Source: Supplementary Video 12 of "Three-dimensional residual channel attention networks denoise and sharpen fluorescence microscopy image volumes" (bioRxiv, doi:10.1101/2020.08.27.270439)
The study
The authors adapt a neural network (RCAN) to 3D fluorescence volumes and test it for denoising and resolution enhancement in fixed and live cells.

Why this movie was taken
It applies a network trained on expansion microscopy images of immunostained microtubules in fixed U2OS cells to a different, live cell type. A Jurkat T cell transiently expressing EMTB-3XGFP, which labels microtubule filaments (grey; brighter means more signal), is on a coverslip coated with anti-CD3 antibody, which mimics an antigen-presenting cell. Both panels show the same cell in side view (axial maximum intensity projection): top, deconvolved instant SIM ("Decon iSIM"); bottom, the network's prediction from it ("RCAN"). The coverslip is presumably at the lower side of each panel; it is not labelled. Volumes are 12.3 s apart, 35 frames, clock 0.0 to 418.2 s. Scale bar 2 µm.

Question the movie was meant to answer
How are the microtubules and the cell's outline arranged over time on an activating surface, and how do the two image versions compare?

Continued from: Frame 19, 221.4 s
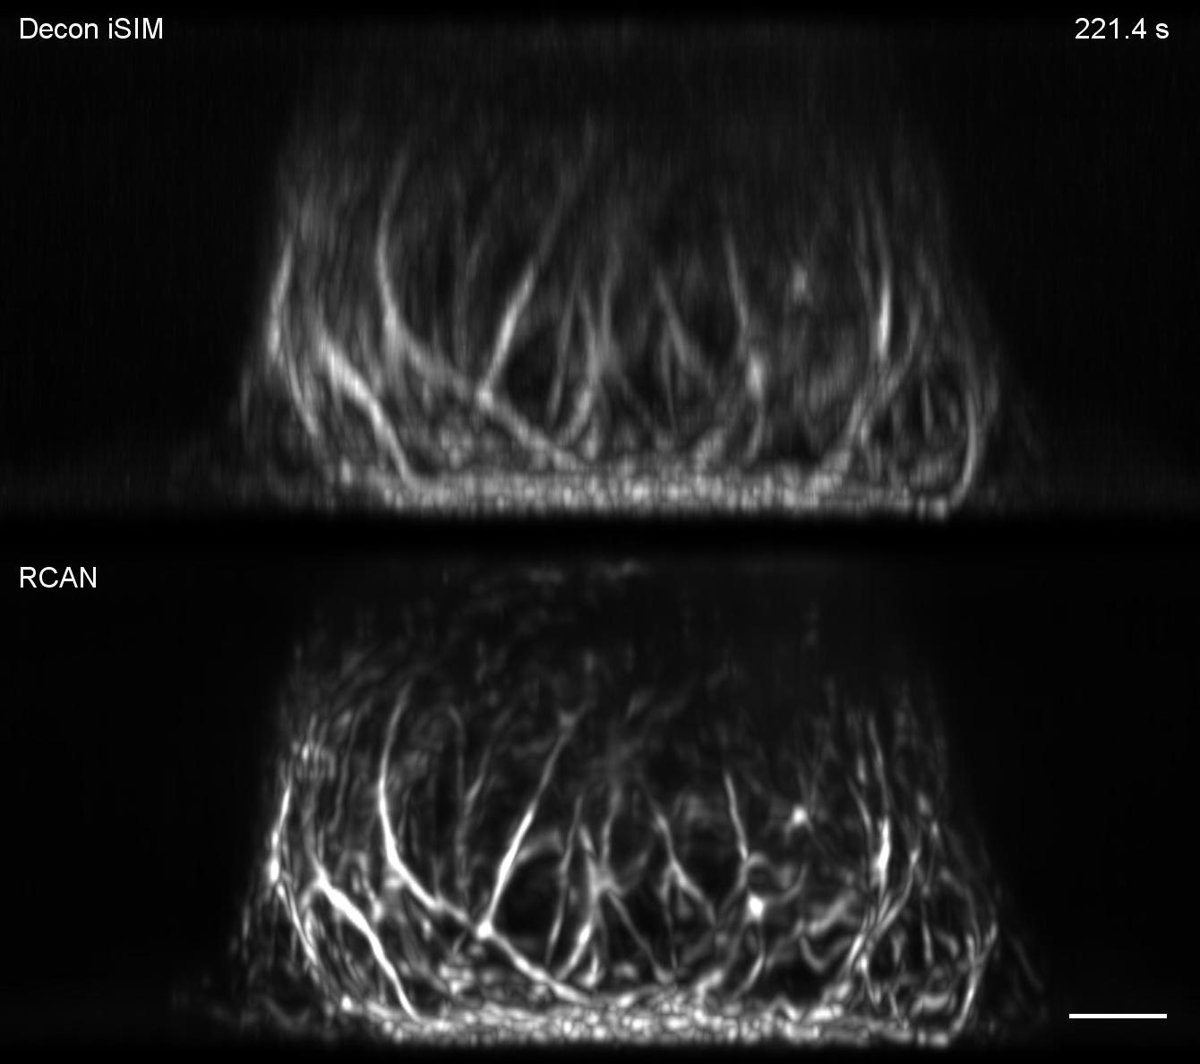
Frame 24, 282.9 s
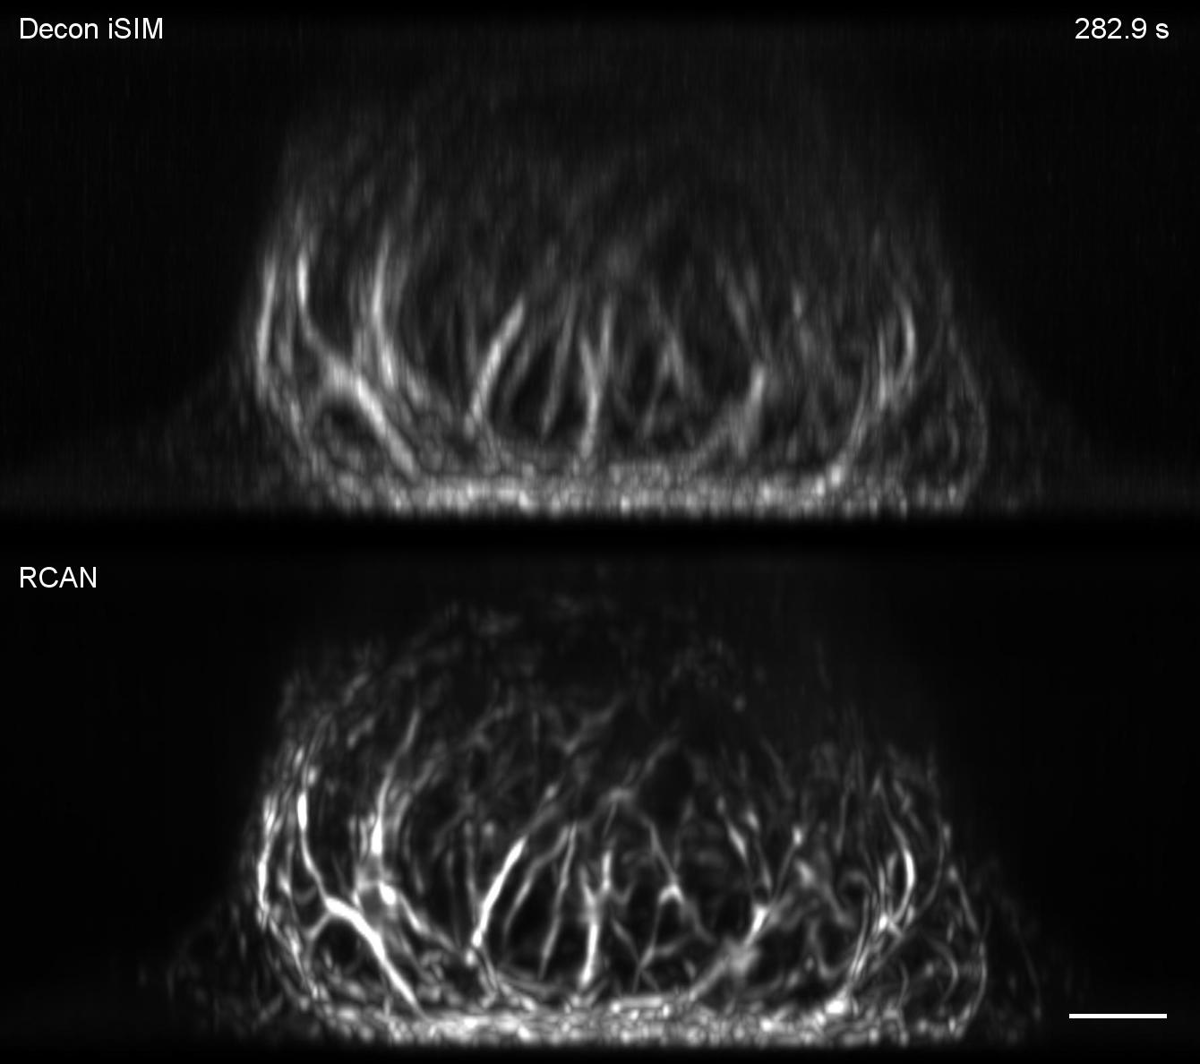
The T cell's settling slows while its thin margin keeps widening. The V-junction, the kink and the flank bend sink only about 0.3–0.6 µm in 61 s, against 0.8–1.3 µm before. The dense basal layer gains little beyond 13–14 µm, but a faint sloping skirt reaches farther past it on both sides, best seen in iSIM. The cell body may be nearing mechanical balance while actin still advances the edge.

Long filaments stand out in this skirt around 246–258 s, then largely fade by 270.6 s. A lateral view of the same cell shows curved, looping filaments in its thin margin at these times, changing from one volume to the next. This fits microtubules probing the margin, bending and shrinking back.

The kinked bundle's stretch from the V-junction to the base fades by 258.3 s, through disassembly or debundling. The junction loses its strongest arm, which weakens it as a centrosome candidate and favours a crossing. Near mid-cell, by 258.3 s, a small fork gathers at a bright node about 3 µm above the base's lower edge and barely moves; it is a new candidate.

The straight bundle bows and splits, and strands arch over the dark interior, strengthening the case for a cage around the nucleus, which is unlabelled. RCAN shows these arches far more clearly than iSIM, so their fine connections remain uncertain.

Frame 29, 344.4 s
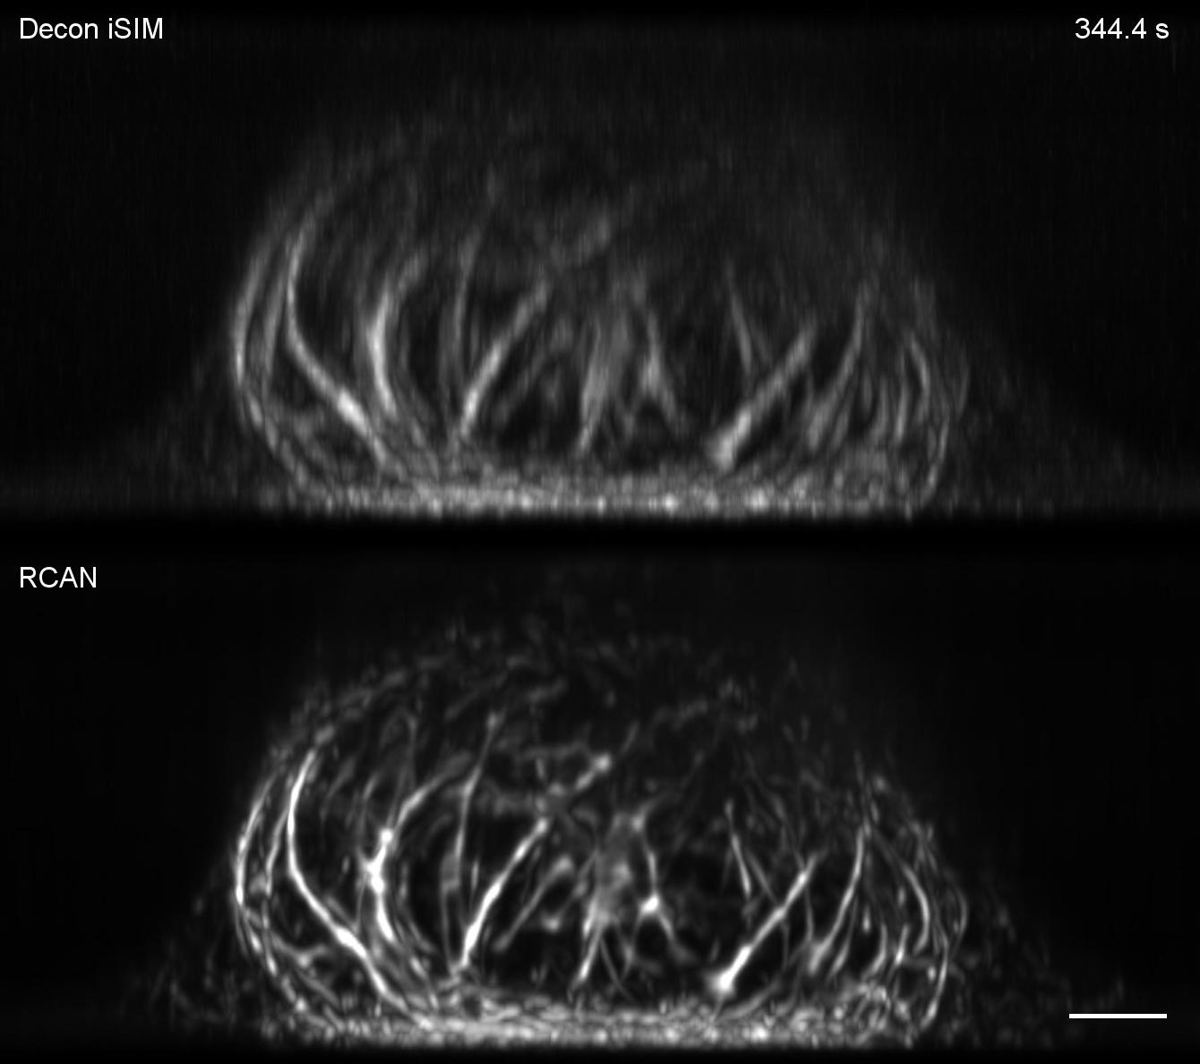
The T cell rounds into a lower dome as its crown sinks by roughly 0.4 µm after 295.2 s, while the widest part of the array stays near 15 µm across. The spreading body therefore seems close to its final footprint. Sparse puncta reach about 20 µm across the skirt, and the lateral view of this cell shows thin filaments growing more numerous in the margin, so the margin is probably still advancing slowly.

The microtubules are straightening into cleaner bundles. On one flank, a fork above the base opens by 307.5 s into one smooth curve running down to the contact, so it was probably a crossing. Toward the other flank, a wispy cluster sharpens into a straight bundle about 3 µm long, ending in a bright focus about 1 µm above the base. Both versions show this; alignment or crosslinking could produce it.

Near the middle, the small fork persists for the whole minute, about 3 µm above the base's lower edge, beside a patch that becomes hazy. It sinks only about 0.2–0.3 µm and remains a centrosome candidate, but RCAN does not resolve filaments in the patch. Arches above it, now also faintly visible in iSIM, support the perinuclear cage.

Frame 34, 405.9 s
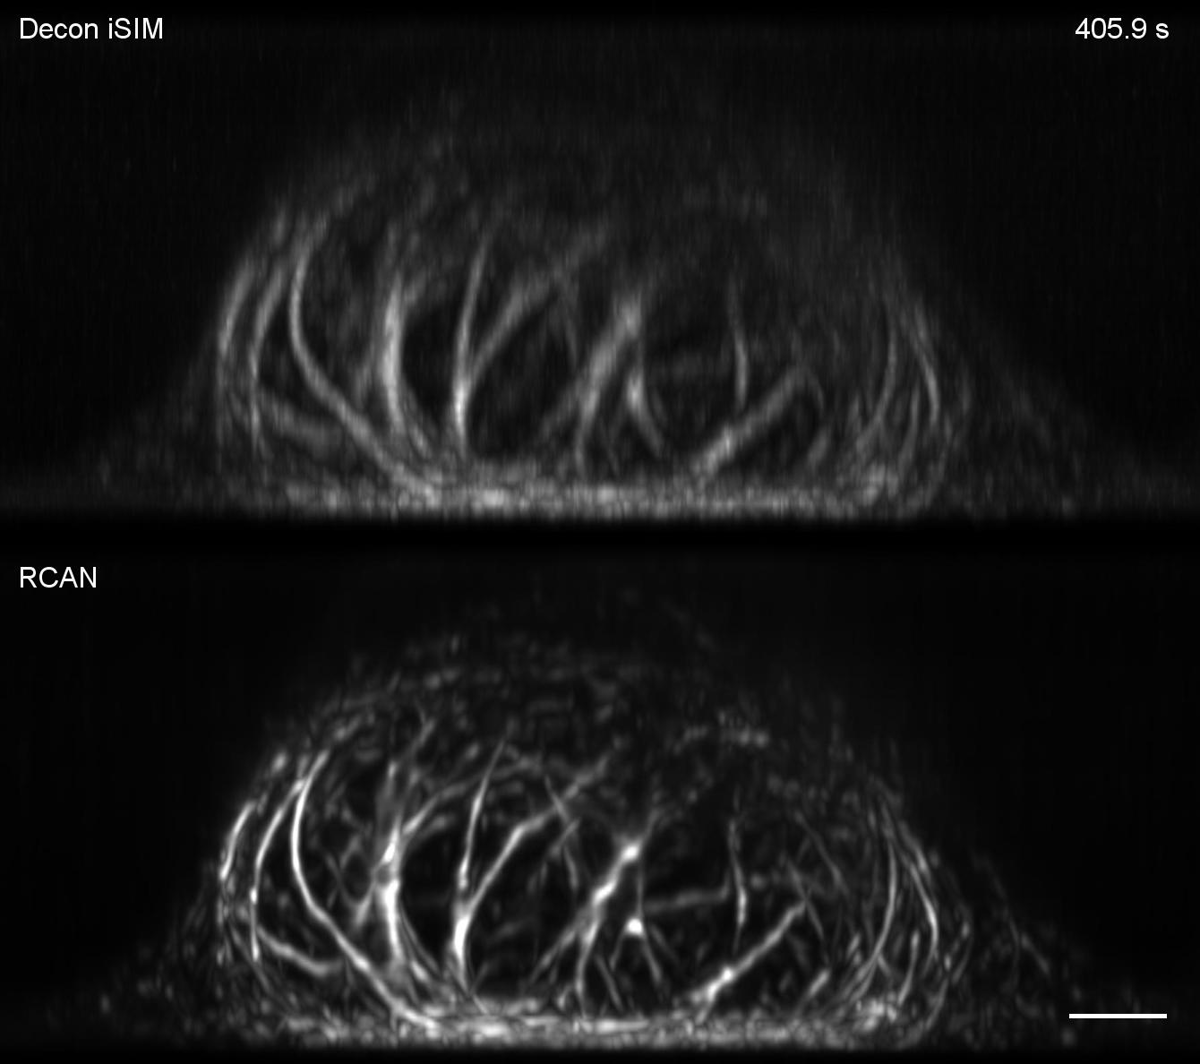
The T cell has almost stopped settling, and it now mainly reorganises its microtubules inside a near-final shape. The crown sinks only about 0.2 µm, and the widest part of the array grows just slightly past 15 µm as one flank bulges outward. Sparse filaments in the skirt reach perhaps 1 µm farther, so the thin margin may still be creeping outward beneath a stable body.

Inside, filaments keep gathering into fewer, smoother bundles. The hazy mid-cell patch resolves by 369 s into a diagonal bundle, and two neighbouring filaments come to share a lower end by 356.7 s, forming a stable V. Both versions show this. Lateral alignment or crosslinking is plausible, though filaments at different depths could overlap in projection. A bent flank bundle also straightens into a smooth arc, perhaps as mechanical strain eases.

The small fork persists, now followed for about two and a half minutes, and sinks by about 0.45 µm to 2.5 µm above the base's lower edge, more than the crown does, with several strands meeting there. It is now my best centrosome candidate, though unproven without a centrosome marker. The low focus ending the opposite bundle dims, so it was probably just a bundle end.

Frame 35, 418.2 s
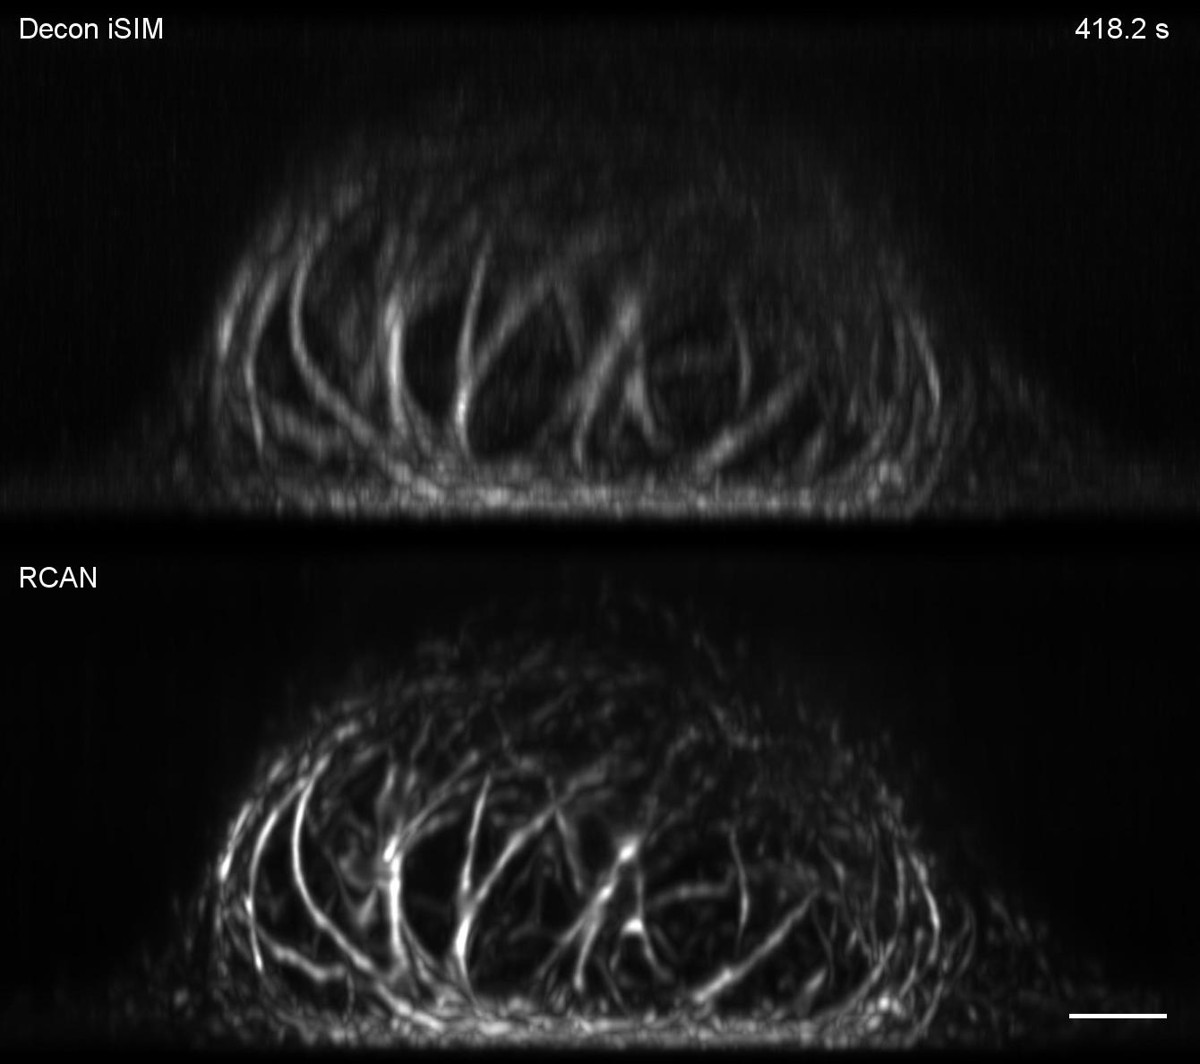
The T cell holds its spread shape through this last interval: the outline, the dense base about 13–14 µm wide and the main bundles stay nearly in place, so settling has essentially stopped while filaments still shift slightly. The V persists, and a strand crosses its slanted arm more distinctly in RCAN. The small fork also stays about 2.5 µm above the base's lower edge, in both versions. It remains a centrosome candidate. A study of Jurkat cells on anti-CD3 glass counted a centrosome as polarised when it lay within 2 µm of the coverslip (PMC7817182), so even if the fork is the centrosome, docking is not shown.

Over seven minutes, the cell widened its dense base from 7–9 µm, sent a thin margin across the whole 25 µm view and lowered its microtubule cage, probably through actin-driven spreading, with dynein's share unresolved.

iSIM and RCAN agree on outline and major bundles. In the skirt, iSIM shows diffuse haze where RCAN draws puncta. The lateral view of this cell shows thin, curved filaments there, clearest in both versions around 220–280 s, so many puncta are probably real microtubules; the late, broken ones on speckled haze are less certain. A smeared patch beside one flank bundle likewise warns against trusting RCAN's finest detail.

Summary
Anti-CD3 cross-links the T cell's receptors. In other T cells, this triggers actin-driven spreading, while dynein pulls microtubules and the centrosome toward the contact. Here the cell starts as a tall body about 15 µm wide on a blunt, tilted base of 7–9 µm. Between 12.3 and 36.9 s two lobes of the base descend by about 0.5 µm while the middle stays up, leaving a notch; the middle follows by 61.5–86.1 s, and the base is continuous over about 10 µm by 110.7 s. From about 86 to 221 s the dense base widens to 12–14 µm while separated microtubule landmarks sink, together at first and less evenly after 160 s, so the cell body is probably settling as actin spreads the margin. A faint diffuse margin runs ahead of the microtubules and reaches both limits of the 25 µm view by 159.9 s. Settling then slows. By 344.4 s the cell is a low dome with its crown in view and a sloping skirt containing sparse filaments, and by 405.9–418.2 s its body is nearly stable, with a dense base of 13–14 µm. Throughout, microtubules grow, disappear and shift within tens of seconds, and they end as fewer, smoother bundles caging dark interior spaces, probably including the nucleus.

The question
The movie answers this partly. Microtubules line the flanks, form a dense basal layer and arch over the interior, while the outline changes from a tall body on a narrow base (0.0 s) through flattening (86.1, 159.9 s) to a skirted dome (344.4, 418.2 s). The outline is inferred from the microtubule reporter, without a membrane marker, and the margin's true edge lies outside the view. RCAN separates bundles that iSIM shows as haze, and both agree on the major ones. The lateral view of the same cell supports real filaments in the skirt, but RCAN's finest strands cannot be verified without ground truth, and at 344.4 s it leaves a mid-cell patch unresolved. In projection, crossings can also look like junctions.

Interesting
The base comes down in two steps, lobes first and middle later, within about a minute. I am confident of this order, because the middle hardly rises while the notch forms, so it is not simply pulled inward. Contact may start at separate adhesions, or dynein or cortical tension may hold the middle up. A membrane marker with interference-reflection imaging of the contact, and dynein or myosin II inhibition in separate cells, would test this.

Interior microtubules coalesce into fewer, straighter bundles as settling stops (344.4–418.2 s). They may be stabilised or crosslinked after activation, but the expressed microtubule-binding reporter may itself promote bundling, and projection can merge filaments. My confidence is moderate. Compare low EMTB expression or labelled tubulin, and a non-activating adhesive surface.

No centrosome is seen docking at the contact. The best late candidate, a small fork followed from about 258 s, sits about 3 µm above the base's lower edge, then sinks to 2.5 µm by 405.9 s. That is just outside the 2 µm used to call Jurkat centrosomes polarised on anti-CD3 glass (PMC7817182). Polarisation could be incomplete, or the fork could be a crossing. My confidence is low. A centrin or pericentrin marker, with longer imaging, would decide.

